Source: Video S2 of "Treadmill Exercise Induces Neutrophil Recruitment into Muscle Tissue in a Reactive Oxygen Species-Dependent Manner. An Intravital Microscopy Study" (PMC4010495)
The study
The authors run mice on an electric treadmill until fatigue, then image the small vessels of the quadriceps muscle in the living, anaesthetised animal at set times afterwards. They ask how white blood cells behave there and whether reactive oxygen species matter.

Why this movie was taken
It is the representative exercised animal, filmed 12 hours after the run; a separate movie, not shown here, gives the non-exercised control. The mouse is wild-type C57Bl/6, with no drug treatment mentioned. Rhodamine 6G was injected into the blood to label leukocytes fluorescently (bright in this single greyscale panel); the paper says it also labels platelets. Epifluorescence intravital microscopy, 20x objective, of the exposed muscle; the caption calls the vessel a postcapillary venule. Vessels chosen for the study were 30-40 µm in diameter and fully perfused. No clock or scale bar is visible in the frames supplied, and the frame interval is not stated.

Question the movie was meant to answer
How do the labelled cells behave in the muscle venule 12 hours after the exercise, and where are they?

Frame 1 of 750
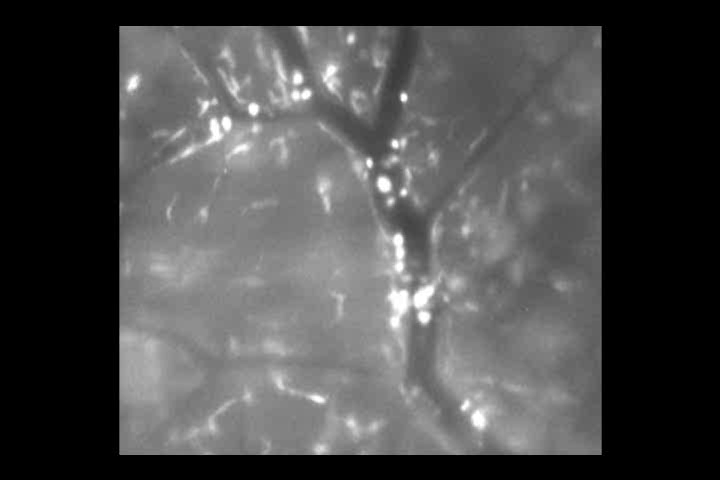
A postcapillary venule collects blood from the muscle capillaries, and its endothelium is where leukocytes usually leave the circulation. In inflamed venules generally, selectins let leukocytes tether and roll, chemokines then activate their integrins, and they arrest on ICAM-1 or VCAM-1 before crawling and crossing the wall. The experiment asks whether exhaustive running has pushed this quadriceps endothelium into recruiting cells 12 hours later.

Here several branches join a common trunk, whose lumen stays dark because red cells and plasma carry little rhodamine 6G signal. Round, labelled cells, most likely leukocytes, already lie against the endothelium: a row of them lines one wall below the confluence, and dense clusters sit on both walls just beyond it. Others lie near the branch points and beside the side branches. This marginal position suggests a wall that captures cells, perhaps helped by disturbed flow at the junction, but a still cannot separate firm adhesion from slow rolling. The smallest bright bodies could be platelets, or cells out of focus.

Elongated and branched labelled shapes lie outside the large vessels. They may be resident perivascular cells, capillary endothelium that took up dye, or emigrated leukocytes; shape alone does not establish emigration. Movement will show which cells are held.

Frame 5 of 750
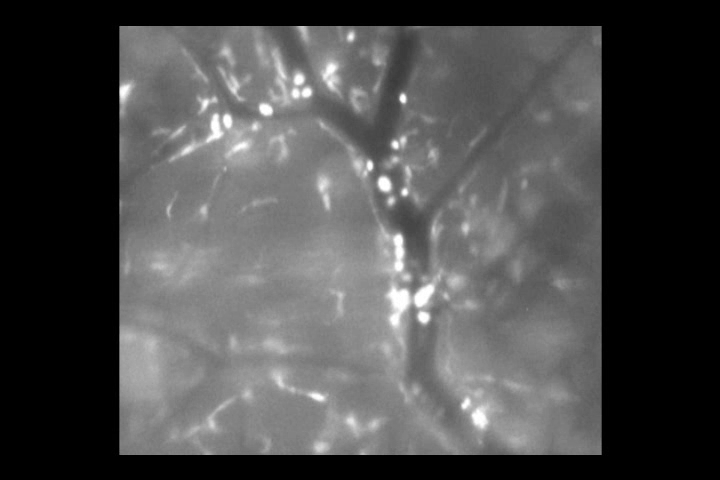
Rolling and holding are now separable. In the small side branch, one leukocyte-sized cell travels along the wall toward the junction with the larger venule, covering about one cell diameter in an uneven advance. Free cells in flowing blood would probably be swept away, so this slow passage fits rolling, in which selectin bonds form at the leading edge and break at the rear. Its direction also supports drainage toward the trunk. A second labelled cell, at the edge of the field, shifts a similar distance, but its vessel is not resolved.

Meanwhile the row below the confluence, the paired clusters beyond it and most cells near the branch points keep their places, while one cell at the upstream confluence may have crept slightly downstream. The venule therefore holds many cells more tightly than the roller, probably through integrins. With an unknown and short interval, this is not yet proof of lasting adhesion, and no cell crosses the wall.

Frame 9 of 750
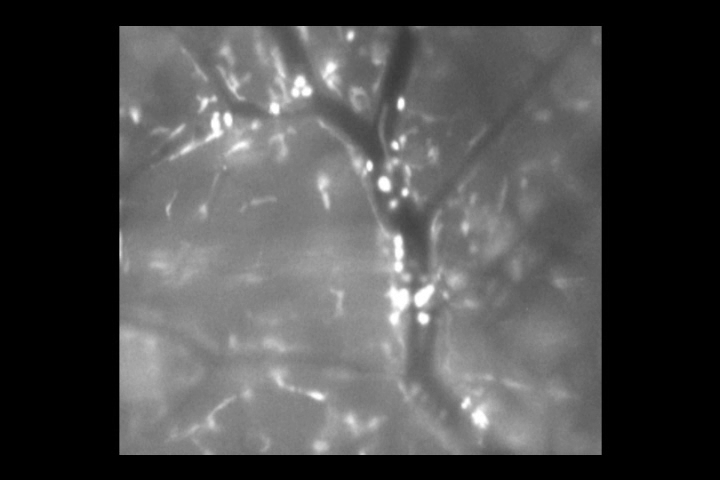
Blood is flowing quickly past cells that the wall is slowing or holding. In the branch entering the confluence opposite the roller's side, thin labelled streaks several cell diameters long appear in the lumen, first higher up and then near the junction. These are probably free leukocytes or platelets smeared within single exposures, and they may not be the same cell.

Against that flow, the side-branch roller gains only about one cell diameter toward the trunk, and a marginal cell in the streaked branch slips about half a diameter downstream. Such slow movement needs adhesive drag, most likely selectin bonds that keep re-forming. The small body in the upper trunk and the top cell of the nearby triplet also shift slightly. The cell at the field edge moves farther, in a vessel still unresolved.

Measured against the fixed perivascular shapes, the wall row and the lowest cell on the opposite wall have slipped about a third of a diameter since the start, so they are probably rolling very slowly. The cluster on the row's own wall has not measurably moved and is the better candidate for firm adhesion, though the interval remains short.

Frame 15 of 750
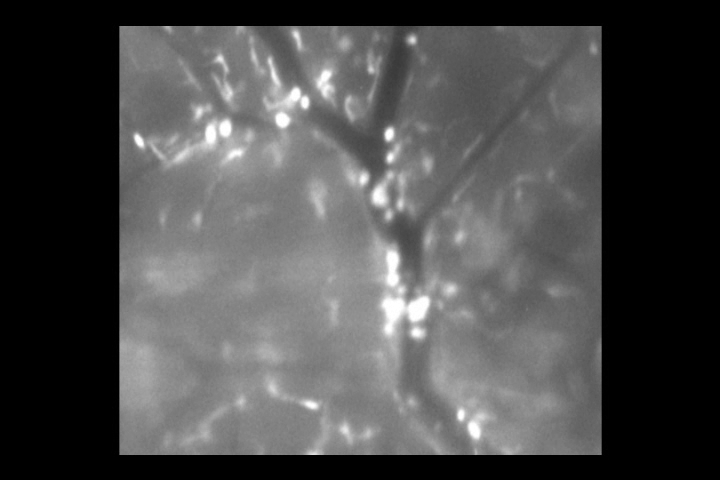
The endothelium is now slowing most of these leukocytes rather than holding them. The whole muscle shifts and drifts out of focus, so I judge motion against stationary neighbours; the thickening and merging of bright cells is blur.

In the streaked branch, the marginal cell advances about two cell diameters toward the confluence, most of it within two recorded steps, then stops beside another wall cell. The side-branch roller gains about one diameter toward the trunk. Such stop-and-go progress fits selectin bonds that form and break; the slowing could mark integrin engagement, but a longer pause is needed to show arrest.

Successive thin streaks appear in the trunk below the confluence and then in the outlet past the paired clusters, confirming that blood drains along the trunk and still passes between the crowded walls. They may not be one cell. Beside this flow the wall row and the opposite cluster creep a quarter to half a diameter downstream, so they are rolling slowly; the cluster on the row's side barely changes. The triplet near the side branch now resolves as only two cells, but defocus could hide the third. No cell visibly crosses the wall.

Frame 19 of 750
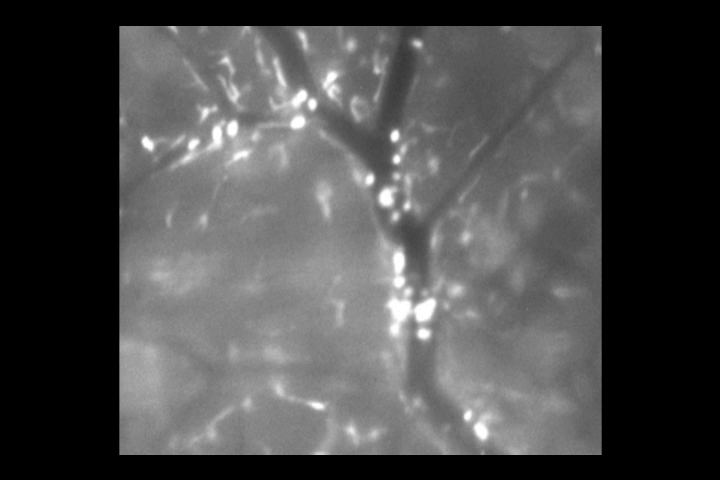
Capture continues, with one leukocyte still rolling and another newly caught. The side-branch roller advances about half a cell diameter and now lies at the mouth of the trunk, its uneven steps consistent with selectin bonds that break and re-form. The thin line behind it is probably a free cell smeared by fast flow: one recorded step earlier a shorter line lay just past the side-branch pair, and it has since moved down to the roller, whereas a venule wall would stay put and a membrane tether would stay attached.

A cell-sized body now sits upstream of the side-branch pair, where streaks and a smear lay in the preceding steps, so it has probably arrived from fast flow and been captured. The field-edge cell has meanwhile curved round toward the same tributary, which suggests that a small vessel there feeds it.

The marginal cell in the streaked branch holds its new site. The wall row and the opposite cluster move little in this interval, yet they have slipped half to most of a diameter since the start, which fits very slow rolling better than arrest. The cluster on the row's side still has not moved. Sharper focus separates the row into individual cells, so this is not new recruitment. No cell visibly crosses the wall.

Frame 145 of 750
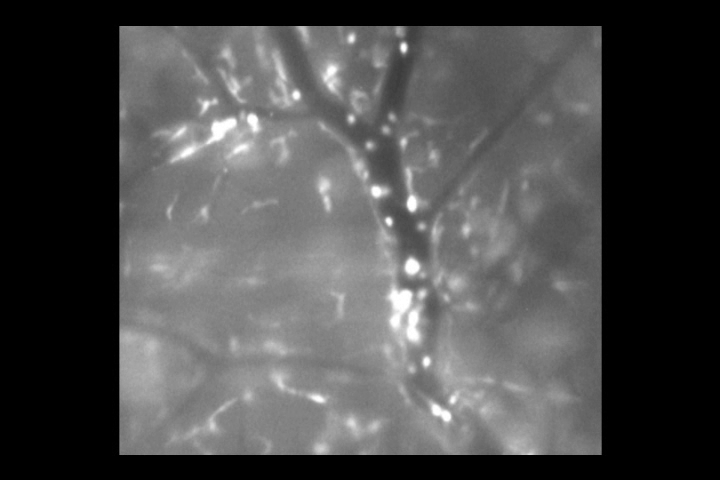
The venule is passing leukocytes along its wall by slow rolling, so the crowd turns over without clearing. The large cell that sat at the confluence rolls down the trunk in a nearly steady track, about seven ordinary cell diameters, or one diameter every 20 frames or so. Free cells in the same flow appear only as streaks, so this pace needs continuous drag, most likely from selectin bonds that renew as fast as they fail.

The other cells move the same way. The wall row slides down into the cluster on its own side, while the opposite cluster glides off toward the outlet, where a new pair is probably made of its leading cells. Most of the group at the mouth of the side branch peels away in single file into the confluence, and some leave as fast streaks.

Two things do not move: a single cell left beside the branch where that group stood, and the irregular core of the aggregate on the row's wall. They are the best candidates for integrin-mediated arrest, although a labelled structure in or beside the wall could look the same. In the last few frames several confluence cells creep by up to a cell diameter. No transmigration is visible; the perivascular shapes keep their places.

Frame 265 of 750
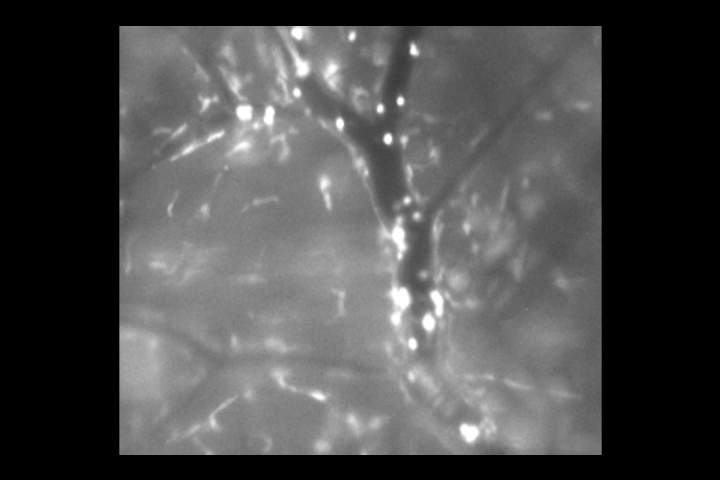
The wall is still capturing and releasing leukocytes, and cells sharing the same flow move at different speeds. In the right upstream branch, one cell covers about three diameters toward the confluence while its neighbour gains barely one, and a cell at the confluence gains one to two. Uneven bond number or adhesion-molecule density would explain this spread, fitting selectin-mediated rolling.

A new cluster has formed on the trunk wall beside the side-branch mouth, yet it creeps downstream with the small bodies around it, so clustering here does not mean arrest. The small bodies may be platelets. By contrast, the lower aggregate keeps its site, and a cell beside the left branch holds position from the previous frame, making them better candidates for integrin-mediated adhesion, unless replacements occupy the same sites. Cells now line the wall opposite the aggregate again.

In the far left tributary, a fast streak reaches a cell clump, which then reorganises into two groups, suggesting capture or a collision freeing held cells. No transmigration is visible.

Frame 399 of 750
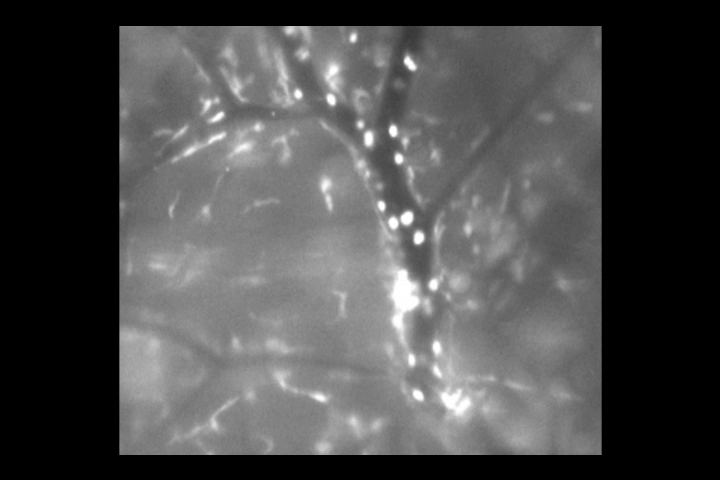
The venule's aggregate is now growing by collecting rolling cells, while groups elsewhere break up. The cluster that was creeping along the trunk wall by the side-branch mouth continues down the same wall, reaches the fixed aggregate and merges with it, and in the latest moments a small body comes down that wall and joins too. A held core that stops or slows later arrivals would produce this growth. Held cells may be capturing them: in flow chambers, neutrophils use L-selectin and PSGL-1 to tether to neutrophils already rolling (PMC5437312). Platelets could also add to the mass.

The far left tributary has lost its clump and its lumen stayed open for a long stretch, so that hold was reversible; a new streaked body is only now coming in from its upstream end. Near the trunk's side-branch mouth, one wall cell catches its neighbour and the leading one advances about two diameters, while a nearby pair gains about one, again fitting unevenly bonded rolling. Fewer cells face the aggregate, but cells line both outlet walls and a cluster holds there. No transmigration is visible.

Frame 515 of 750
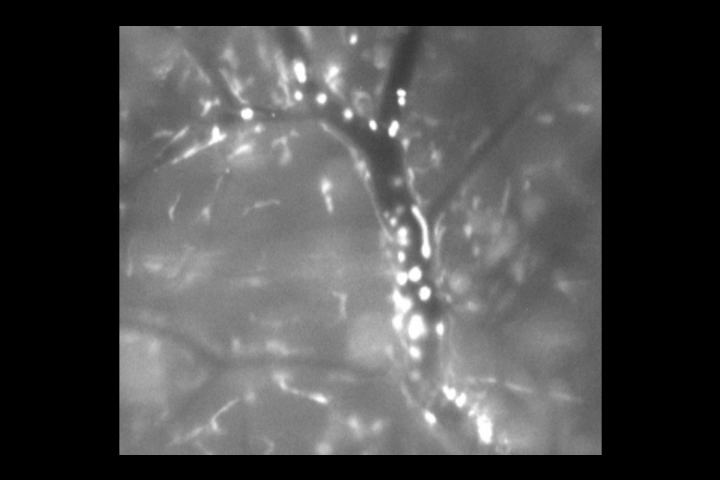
The trunk endothelium carries most of its leukocytes in slow rolling, and blood flow strips one of them off abruptly. The pair at the side-branch mouth and the cells behind it have rolled down the trunk in near-parallel tracks, about five diameters, at a pace similar to the earlier rollers. The cell on the wall just above the mouth creeps about one diameter, then vanishes as a streak about four diameters long appears, running from its position to its downstream neighbour. Probably its last selectin bonds failed and flow carried it along the wall within one exposure; a stretched membrane tether is less likely, as no cell body remains upstream.

The big aggregate has shed its recent additions: a separate mass and single cells now string down the lumen from it, while the core on the wall keeps its site. The outlet cluster has crept about two diameters downstream, so it too was rolling.

Upstream, three cells in the left branch creep half to just over one diameter, while the cell beside that branch again keeps its site, the best candidate for integrin-mediated arrest. A large body in the far left tributary advances about one diameter, then pauses. No transmigration is visible.

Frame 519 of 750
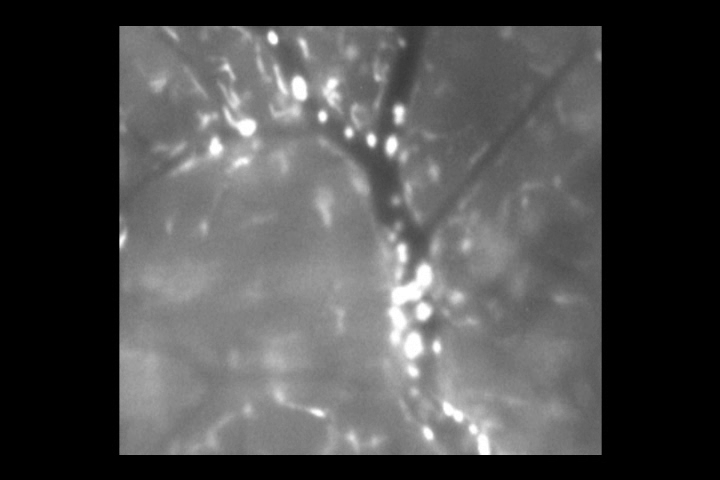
The trunk endothelium appears to recapture a leukocyte that flow had just torn loose. The long streak at the side-branch mouth has cleared, and an enlarged, elongated labelled body now sits near its downstream end, touching the pair below. Most likely the released cell caught up with its neighbour and both advanced about half a diameter, slowed by renewed bonds to the wall or to each other. This favours release over a stretched tether. Defocus exaggerates the apparent merging, and the two cells' identities are not proven.

The whole muscle has shifted, but measured against neighbours, most wall cells, the main mass and the outlet chain keep their sites. They resist the flow that moved the released cell, although earlier turnover warns that such holding may be brief. The file of cells in the left branch is complete. The long-held small cell beside that branch is not seen, but the tissue at its site is out of focus as well, so this is no evidence of detachment. In the far left tributary, a curved streak now reaches the paused large body, perhaps another arrival. No transmigration is visible.

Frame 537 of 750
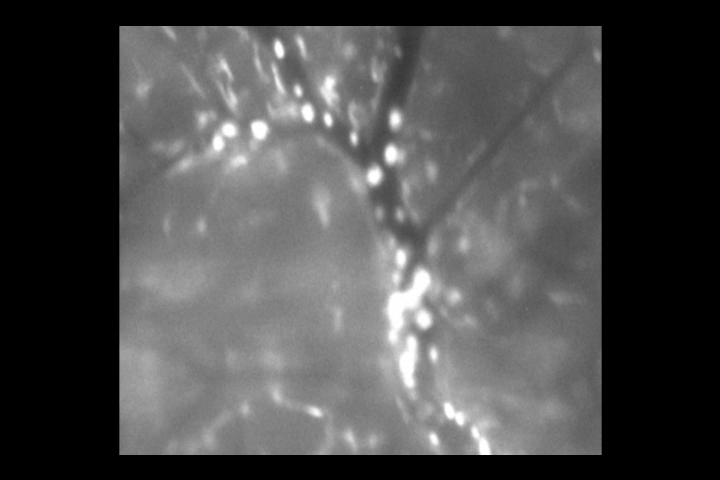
Leukocytes are being exchanged one at a time along the upstream wall, with release, fast passage and recapture following within a few frames. In the far left tributary, the paused body sends a streak downstream and is left smaller, then another cell settles just behind it, so the curved streak seen earlier was probably an arrival that displaced a held cell.

In the left branch, the leading cell of the file thins, trails a streak into the trunk and is gone in the next recorded step: a detachment caught in progress. Just after that, a large body upstream in the same branch splits. A smaller cell stays at its place, and a streak runs from it past the next cell, which stays put. One step later a bright cell with a tail is farther down, and then a round cell sits on the confluence wall and creeps roughly one diameter. The large body is therefore the likely source, shedding a cell that fast flow carried several diameters before bonds, probably selectins, caught it again.

Neighbours in both branches creep half to one diameter. Downstream, a rounded mass lengthens along the flow until its lower end joins the small cell below, in focus, while the outlet chain holds. No transmigration is visible.

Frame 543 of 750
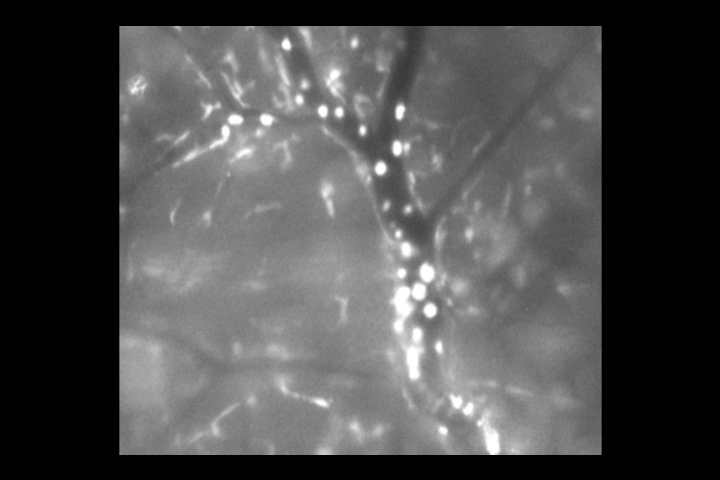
The venule is mostly holding its leukocytes over this short interval, with slow rolling most evident in the left branch. After allowing for the whole-muscle shift, the large cell in that branch creeps nearly one diameter toward the confluence and the smaller cell ahead gains about half. The large cell moves most at first, then slows, while its partner continues, fitting selectin bonds that renew unevenly. The cell nearest the confluence, the recently captured wall cell, the pair on the opposite wall and the outlet chain keep their sites.

A small body behind the large roller and another on the trunk wall become distinct as focus sharpens, so neither proves recruitment. The crowd at the side-branch mouth resolves into separate round cells touching or beside one another.

In the lower elongated group a gap opens between an upper cell and the longer mass below it. Most likely the cells in that mass are bonded unevenly: the lower ones joined the cell downstream and the upper one is lagging. No transmigration is visible; the sharper perivascular shapes stay put.

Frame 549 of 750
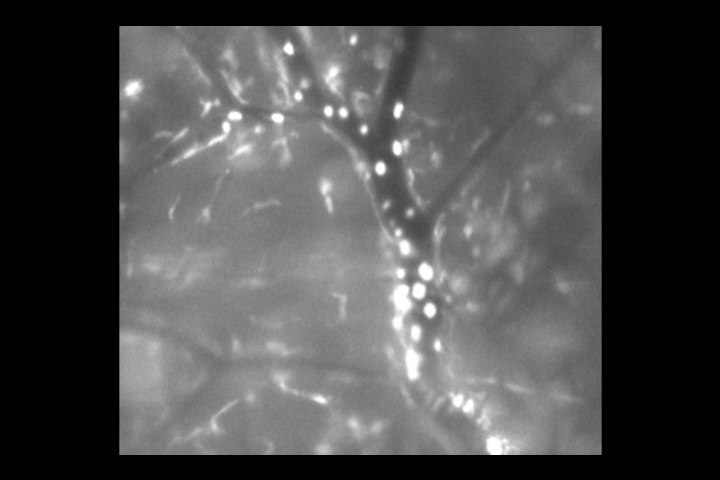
The endothelium is releasing some leukocytes abruptly while others roll slowly, so adhesion is failing cell by cell. In the far left tributary, the leading large cell jumps about one diameter away from the cell behind it in the first recorded step, then stops for the rest of the interval. A brief slip ended by renewed wall bonds would explain this, probably selectin-mediated, with possible integrin help. At the outlet, a cell on the wall opposite the chain vanishes in the same first step while nearby cells stay sharp, favouring detachment into the flow over blur.

In the left branch, the two cells nearing the confluence gain about half a diameter, more gradually, and a cell farther upstream does likewise. The confluence cells and the side-branch crowd hold.

The lowest outlet mass becomes rounder and speckled; defocus or rearrangement could explain this. A flecked body at the field edge, far left, becomes more compact and drifts along the same curve that a labelled cell took at the start before it entered the far left tributary. It is therefore probably a leukocyte carried in a small feeder vessel slightly out of focus, not a cell migrating through tissue. No transmigration is visible.

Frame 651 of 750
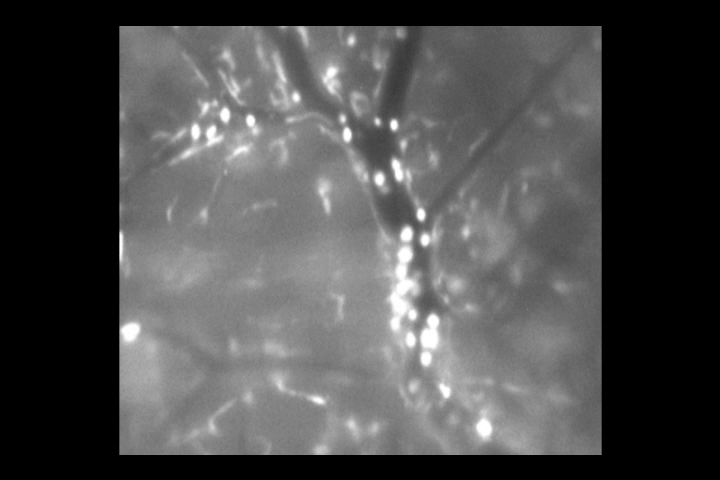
Leukocytes are still being exchanged between flowing blood and the endothelium, and the crowd has redistributed. The wall just beyond the side-branch mouth now carries a nearly continuous column of cells above the fixed core, with three more on the facing wall, while the lower mass and most of the outlet chain have gone. Those downstream holds were therefore reversible too.

The far left tributary gains cells: two come round the curved feeder at the field edge and settle in it, and late in the interval another body enters and leaves an extra cell there, probably captured. Later, one of the pair just ahead disappears and a curved streak over four diameters long appears along the vessel toward the left branch. Probably the missing cell's bonds failed and fast flow carried it away.

Meanwhile two cells roll two to three diameters down the trunk to the side-branch mouth, confluence cells creep about one, and most of the crowd moves little, consistent with selectin rolling alongside probable, but temporary, integrin adhesion. Separation within the column is partly refocusing. Another cell has entered at the opposite, lower part of the field edge, apparently in a small vessel, and shifts by less than a diameter after it appears. No transmigration is visible.

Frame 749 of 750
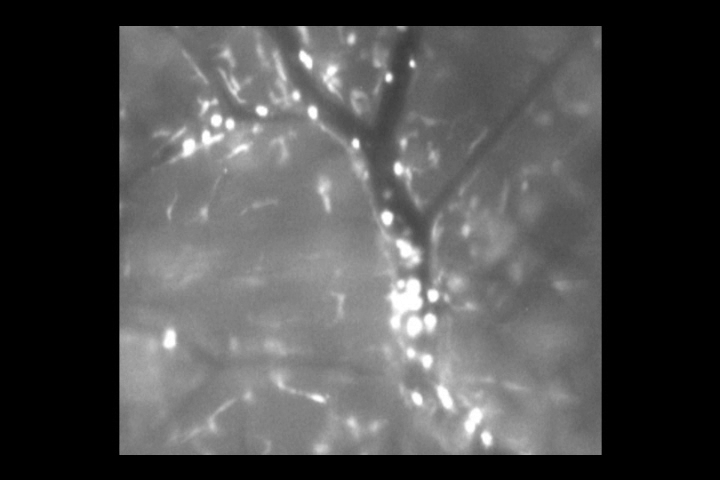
The venule ends the movie still capturing and releasing leukocytes, and holds a dense crowd just beyond the side-branch mouth. The earlier column has rolled down and packed around the fixed core there; the wall cells facing that mouth have gone, and a new chain lies at the outlet.

Late in the interval, a streak enters the far left tributary. A round cell then appears downstream of the held pair and creeps a little over half a diameter, probably captured from fast flow through selectins. In the trunk, one wall cell gains two to three diameters toward the crowd, a confluence cell gains about one, and the crowd's main mass barely moves, perhaps helped by integrins or cell-to-cell bonds. The field-edge cell travels about four diameters along its small vessel.

The streak and every cell stay identical for several frames before the round cell appears, because the recording repeats one exposure, so the capture itself was not filmed. The cell beside the left branch still keeps the site it has held from the start, the best single case of lasting adhesion here. No transmigration is visible: the interactions resolved here remain intravascular.

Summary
Twelve hours after the run, the venule's endothelium slows passing leukocytes, most likely through selectin bonds that break and re-form. Free cells cross the same vessels as streaks, so blood kept flowing. Once muscle movement is removed, most wall cells prove to be rolling: the trunk cells follow near-parallel tracks at roughly one cell diameter every 20 frames, from the start to the end. The wall row and the right-wall cluster of frame 1 had already slipped half to most of a diameter by frame 19.

Two features never moved. A single cell beside the left branch kept its site from frame 1 to 749, and an irregular bright core stayed on the left trunk wall below the right side-branch junction. Rolling cells reached that core, swelled it (around frames 50–95, 360–420 and after 640) and then partly slid past it toward the outlet. Around frames 515–549 individual cells detached within one recorded step, and some were apparently recaptured a few diameters downstream. The tissue's branched perivascular cells or structures kept their places.

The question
Labelled cells, mostly leukocyte-sized, roll along the wall of the trunk, both upstream branches and the far left tributary, and gather at a few held sites. They appear intravascular, and no crossing of the wall is resolved. The movie answers the question for rolling and location. Firm adhesion is usually scored as 30 s without movement (PMC2246221, and the caption of the paper's control film). The frame interval is not stated, and at an ordinary video rate in real time these 750 frames would last about 25–30 s, so even the two fixed sites cannot be scored. The recording also holds one exposure for several frames about every 37 frames, which hides short events. Widefield imaging could miss emigration above or below the vessel; the paper's confocal film of an exercised animal shows labelled neutrophils outside as well as inside a stained vessel.

The paper's control film shows a narrower, nearly empty venule, with one fixed bright pair and a few faint bodies late on. The contrast fits recruitment after exercise, but it is one vessel per condition, and exposure may differ. Reactive oxygen species are not tested here.

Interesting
1. The left wall below the right side-branch junction holds cells in every frame, and rollers pile up there. A firmly adherent core could catch arrivals, or the site could be favoured by flow; in inflamed pial vessels, adherent leukocytes were commoner just past places where the lumen widens (PMC6008471). The persistence is clear; the cause is a guess, and the core could be a perivascular cell. Flow mapping with microspheres plus P-selectin, ICAM-1 and VCAM-1 staining would test it.

2. The thin right side branch stays free of bright cells throughout, while the far left tributary repeatedly receives and loses them. Its endothelium may be less activated, or it may receive fewer leukocytes. I am confident in the difference, not the reason. Counting delivered and captured cells per branch, with the same staining, would separate these.

3. Clusters grow as rollers catch up with slower cells, then come apart. Leukocytes may hold one another: neutrophils tether to rolling neutrophils through L-selectin and PSGL-1 in flow chambers (PMC5437312). Platelets may bridge them, or unequal rolling speeds alone may crowd them. I am unsure, since blur mimics merging and rhodamine 6G labels both cell types. Separate Ly6G and CD41 labels, with PSGL-1 or L-selectin blockade, platelet depletion and faster confocal imaging, would test this.

